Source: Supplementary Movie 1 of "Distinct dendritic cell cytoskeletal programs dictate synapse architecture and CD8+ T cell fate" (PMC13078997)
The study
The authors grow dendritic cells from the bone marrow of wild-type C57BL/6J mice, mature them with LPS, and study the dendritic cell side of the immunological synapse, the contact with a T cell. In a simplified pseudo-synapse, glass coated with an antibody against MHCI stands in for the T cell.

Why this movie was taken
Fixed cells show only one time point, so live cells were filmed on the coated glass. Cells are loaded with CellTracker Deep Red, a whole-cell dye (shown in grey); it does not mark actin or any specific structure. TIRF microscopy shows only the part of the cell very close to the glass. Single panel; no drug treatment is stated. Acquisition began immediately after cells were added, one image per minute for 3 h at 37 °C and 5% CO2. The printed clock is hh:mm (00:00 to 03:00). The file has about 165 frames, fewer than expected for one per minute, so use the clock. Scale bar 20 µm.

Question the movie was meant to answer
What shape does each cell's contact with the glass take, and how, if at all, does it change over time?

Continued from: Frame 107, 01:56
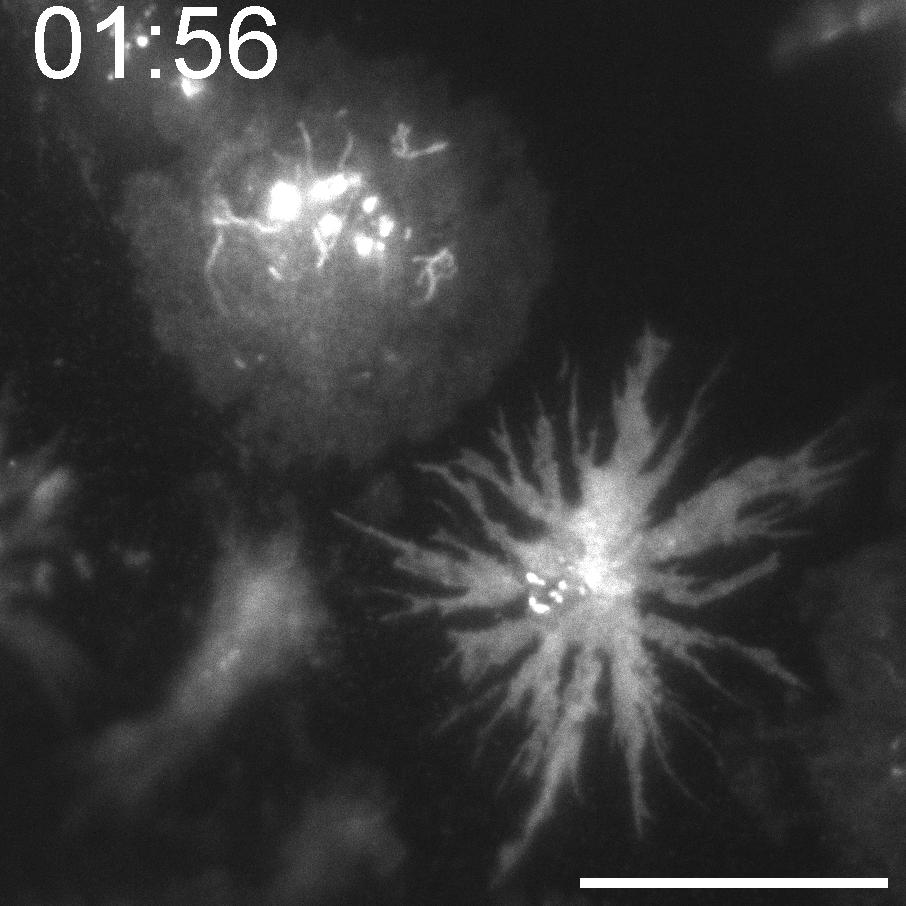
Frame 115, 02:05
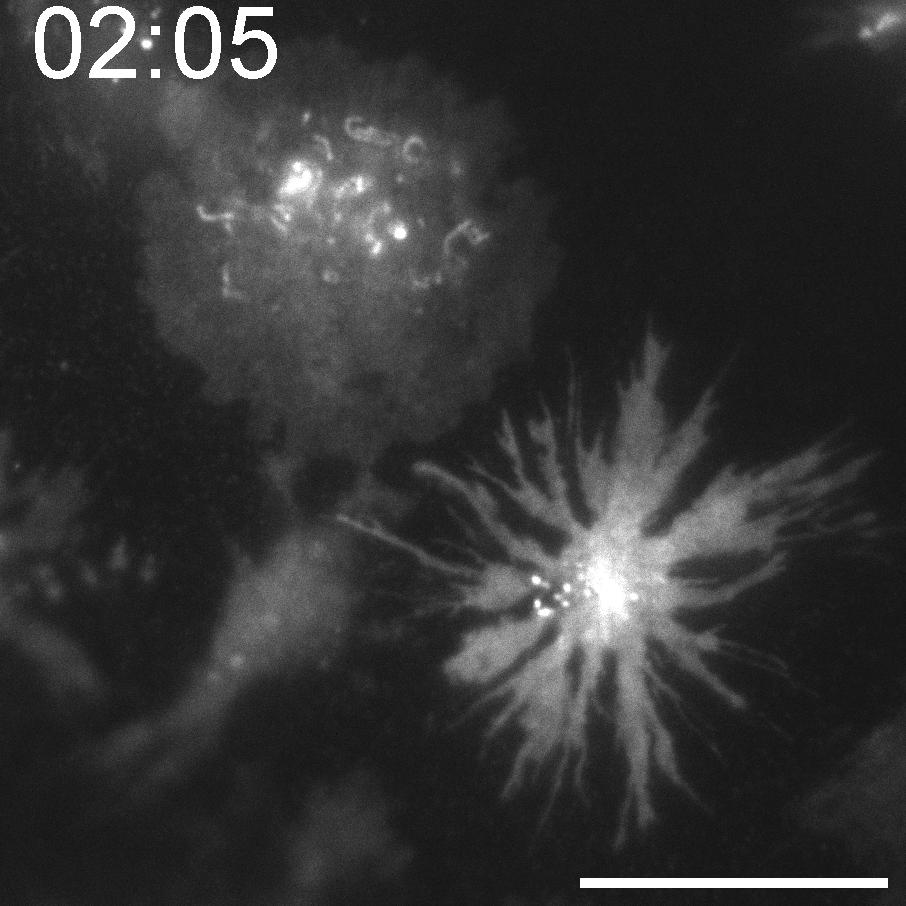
The star-shaped dendritic cell is turning over its arms while gathering cytoplasm at its hub. By about 02:01 its longest lower arm has lost some 5 µm, while another arm ends in a broad, rounded lobe by 02:05. The long side arm alternates between sheet and frayed strands within minutes, so zippering there is not a one-way process. Rods lie in that arm at 01:59 and 02:02, again fitting brief organelle entry. Its hub condenses from 02:02 into a compact bright centre beside the steady round bodies, suggesting that cell body settles toward the glass.

The faint neighbour beside the star spreads to its widest at 01:57–01:58, then withdraws unevenly and is mostly gone by 02:04, so this encounter is also temporary.

The first cell keeps its filled disc, but thin processes now nearly bridge to the elongated cell, whose near end stays broad and bright to about 02:02 and then dims. The disc's probable mitochondria change from long strands at 02:04 to short curls at 02:05; fission is possible, but a slight focus shift could also explain this. A small dark patch, under 2 µm wide, is now visible near the disc's lower margin, perhaps locally lifted membrane. Still no ring.

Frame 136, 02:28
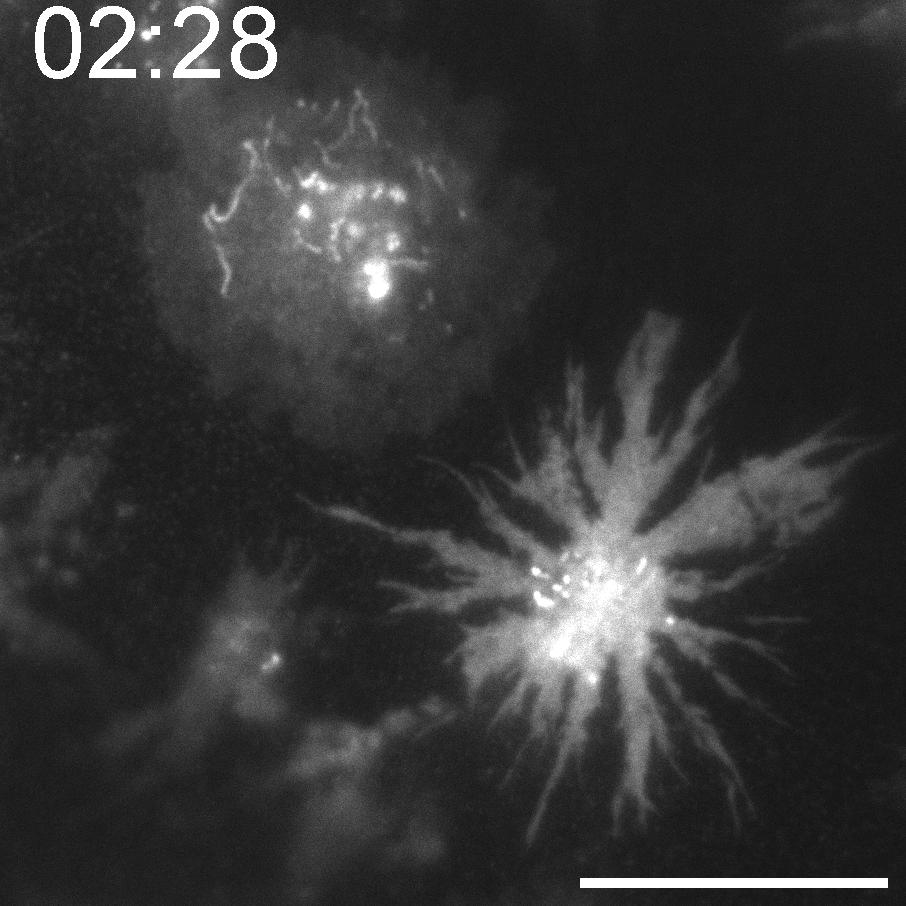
The star-shaped dendritic cell keeps reworking its interior while its arms hold roughly the same reach. From 02:06 to 02:13, elongated bright bodies appear at one arm base after another around the hub, and one lies farther out in a lower arm at 02:16. The central mass is compact again by 02:16–02:20, then disperses and shifts toward the lower arm bases by 02:28. The rounded lobe there had merged into a wider sheet by 02:09, well before this shift, so the surge did not cause that widening. The round bodies beside the hub stay put, probably tethered.

The faint neighbour makes a third brief approach, widest at 02:08, and has largely gone by 02:10.

The first cell keeps its disc, but its brightest bodies move several micrometres across it, and the short curls give way to branched strands nearly 10 µm long. Lasting mitochondrial fragmentation at 02:05 is therefore unlikely.

Its bridge to the elongated cell is lost by about 02:20 as that cell shrinks back. At 02:28 a ragged string of patches suddenly spans from the elongated and second cells to the star's lower arms. It was absent a minute earlier, so a process already above the glass probably touched down rather than grew along it. Still no ring.

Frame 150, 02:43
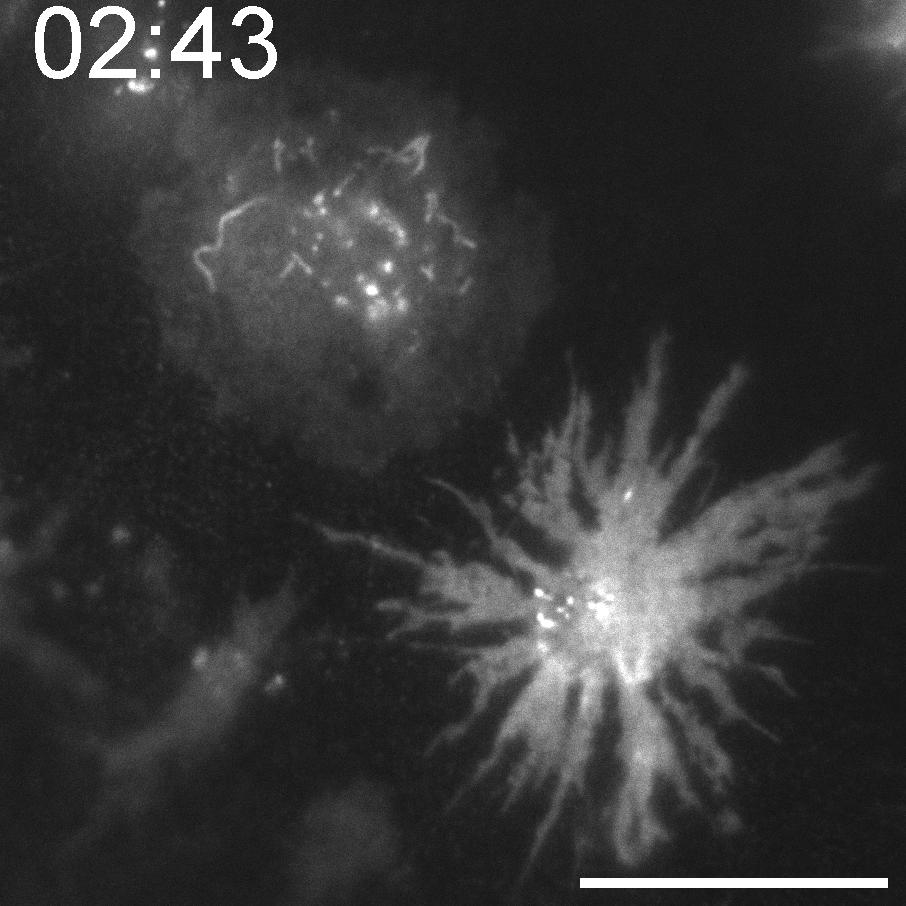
The star-shaped dendritic cell is redistributing cytoplasm from its centre into its contact without gaining much reach. Its hub is compact and bright at 02:30, then dims and spreads, and by 02:43 a smoother sheet fills the arm bases on the side of the long arm. Arm remodelling stays local: the broad lower-side sheet divides into strands by 02:41, one lower arm ends broader and about 2 µm farther out, and a side lobe at 02:34 shrinks within two minutes. Bright rods or spots appear in an upper arm from 02:36 to 02:43 and in the long arm at 02:38–02:41, again fitting organelle entry, probably along microtubules. The round bodies still hold their place.

The ragged string of patches below the star is gone by 02:29. Smaller patches touch nearby at 02:30 and 02:31 and also vanish, so these contacts last about a minute.

The first cell keeps its disc. Its central bodies hold their brightness to 02:41 and dim by about a quarter at 02:43, too briefly to infer sustained transport from the glass; a small vertical or focus shift would also do this. The small dark patch near its lower margin is still at the site seen around 02:10, so locally lifted membrane or excluded dye is stable there; it is not a ring.

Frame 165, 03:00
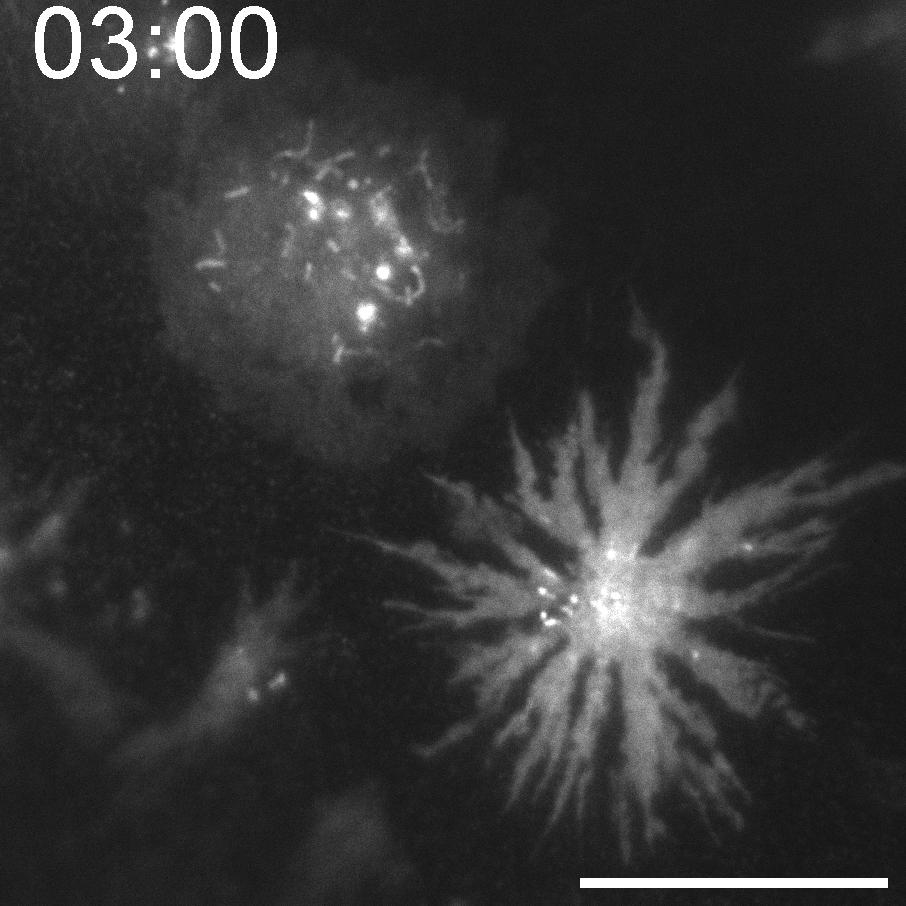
The star-shaped dendritic cell ends the recording still dynamic. Bright elongated bodies crowd its lower arm bases at 02:45–02:49, so cytoplasm or organelles surge into the contact again. The sheet at its arm bases opens back into deep clefts by 03:00, so the filling at 02:43 was reversible. Its hub is compact and bright again from 02:49. One upper arm and the long arm each reach about 2 µm farther, and thin lower-side strands become a broad arm, while the long arm separates further. A bright rod crosses an upper base at 02:58 but is gone by 03:00. The round bodies never leave the hub's side.

The first cell keeps its disc, and its central bodies brighten, dip at 02:48 and recover, so these are fluctuations rather than a lasting loss. Its dark patch persists.

Over three hours, the two best-followed cells keep the shape each formed early, disc or star, despite constant internal turnover. Other contacts do not: the second cell's filled disc of about 15 µm has dwindled to a dim ragged patch of about 8 µm, and the multi-armed cell to a thin strip. None is ring-shaped in this dye, though a ring of actin would be invisible here. Differences in landing, membrane folding or cortical actin probably set the shape.

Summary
LPS-matured dendritic cells engage anti-MHCI glass by touching it at small sites and then bringing more membrane close, probably by antibody capture of MHCI, perhaps with actin-driven protrusion. At 00:00 only small touches exist. One cell spreads into a filled disc of about 14 µm by 00:01 and 25 µm by 00:14. Its outline then changes little, gaining and later losing some margin and veil, while probable mitochondria and other bodies keep moving inside. Its basal signal roughly halves by 03:00.

Another cell lands from 00:12 as a ridge, patches and thin processes, and becomes a star by 00:20. Distant footholds joined back to the hub help its span reach about 35 µm by 00:39. From then on it mostly remodels: arms widen, merge, split and withdraw, and bright cytoplasm surges into arm bases, most strongly at 01:26–01:29. By 03:00 arms surround the hub more evenly and it spans about 37 µm. A filled neighbour reaches the star, retreats by 01:33 and returns at least twice, so contacts are reversible. The slow outlines conceal continuing turnover.

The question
The contacts take different shapes: a filled, scalloped disc, a star of radiating arms, and irregular or elongated sheets. The first disc and the star appear early (00:01–00:20) and keep their class to 03:00. Other cells do not all keep theirs: a second disc of about 15 µm shrinks to a ragged patch of about 8 µm, and a multi-armed sheet (00:39) becomes elongated by 01:10 and a thin strip by 03:00. No disc becomes a star or the reverse. Fast early spreading gives way to local remodelling, clearest in the star at 00:14, 01:10, 02:05 and 03:00. No followed cell forms a ring in this dye.

The movie answers the question clearly for the two best-followed cells but only partly for the population: other cells are faint, partly out of view or followed briefly. It cannot show actin organisation, nor whether MHCI binding, rather than adhesion generally, sets the shape.

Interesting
First, the star builds contact from distant footholds inward (00:20–00:27 and again 01:23–01:25, before a cytoplasmic surge), yet arms later split again (01:52, 03:00). MHCI zippering may compete with actomyosin tension or membrane recycling. Anti-MHCI beads were reported not to recruit F-actin in dendritic cells, unlike anti-MHCII beads (reviewed in PMC8366227), so passive capture deserves a direct test. The behaviour is clear, the mechanism uncertain. Film actin and membrane labels together, inhibit Arp2/3, formins or myosin II, and vary antibody density or use a non-MHCI coating.

Second, small round bodies stay beside the star's hub from about 00:40 to 03:00, drifting only some 2–3 µm, while cytoplasm and rods move past. They may be endolysosomes tethered near the centrosome, or trapped in a membrane fold. Their persistence is fairly certain, their identity unknown. Label LAMP1 and the centrosome, and depolymerise microtubules.

Third, discs and a star coexist on the same coating, and the discs dim while the star's arms keep their signal, which bleaching alone does not readily explain. Maturation state, MHCI level or landing geometry could commit a cell early; fascin, an actin bundler that rises on maturation and controls dendrite formation (PMC8366227), is one candidate for the star. Confidence is low with so few well-followed cells. Sort cells by MHCI and maturation markers, film many from landing, and test whether either shape primes CD8+ T cells better.

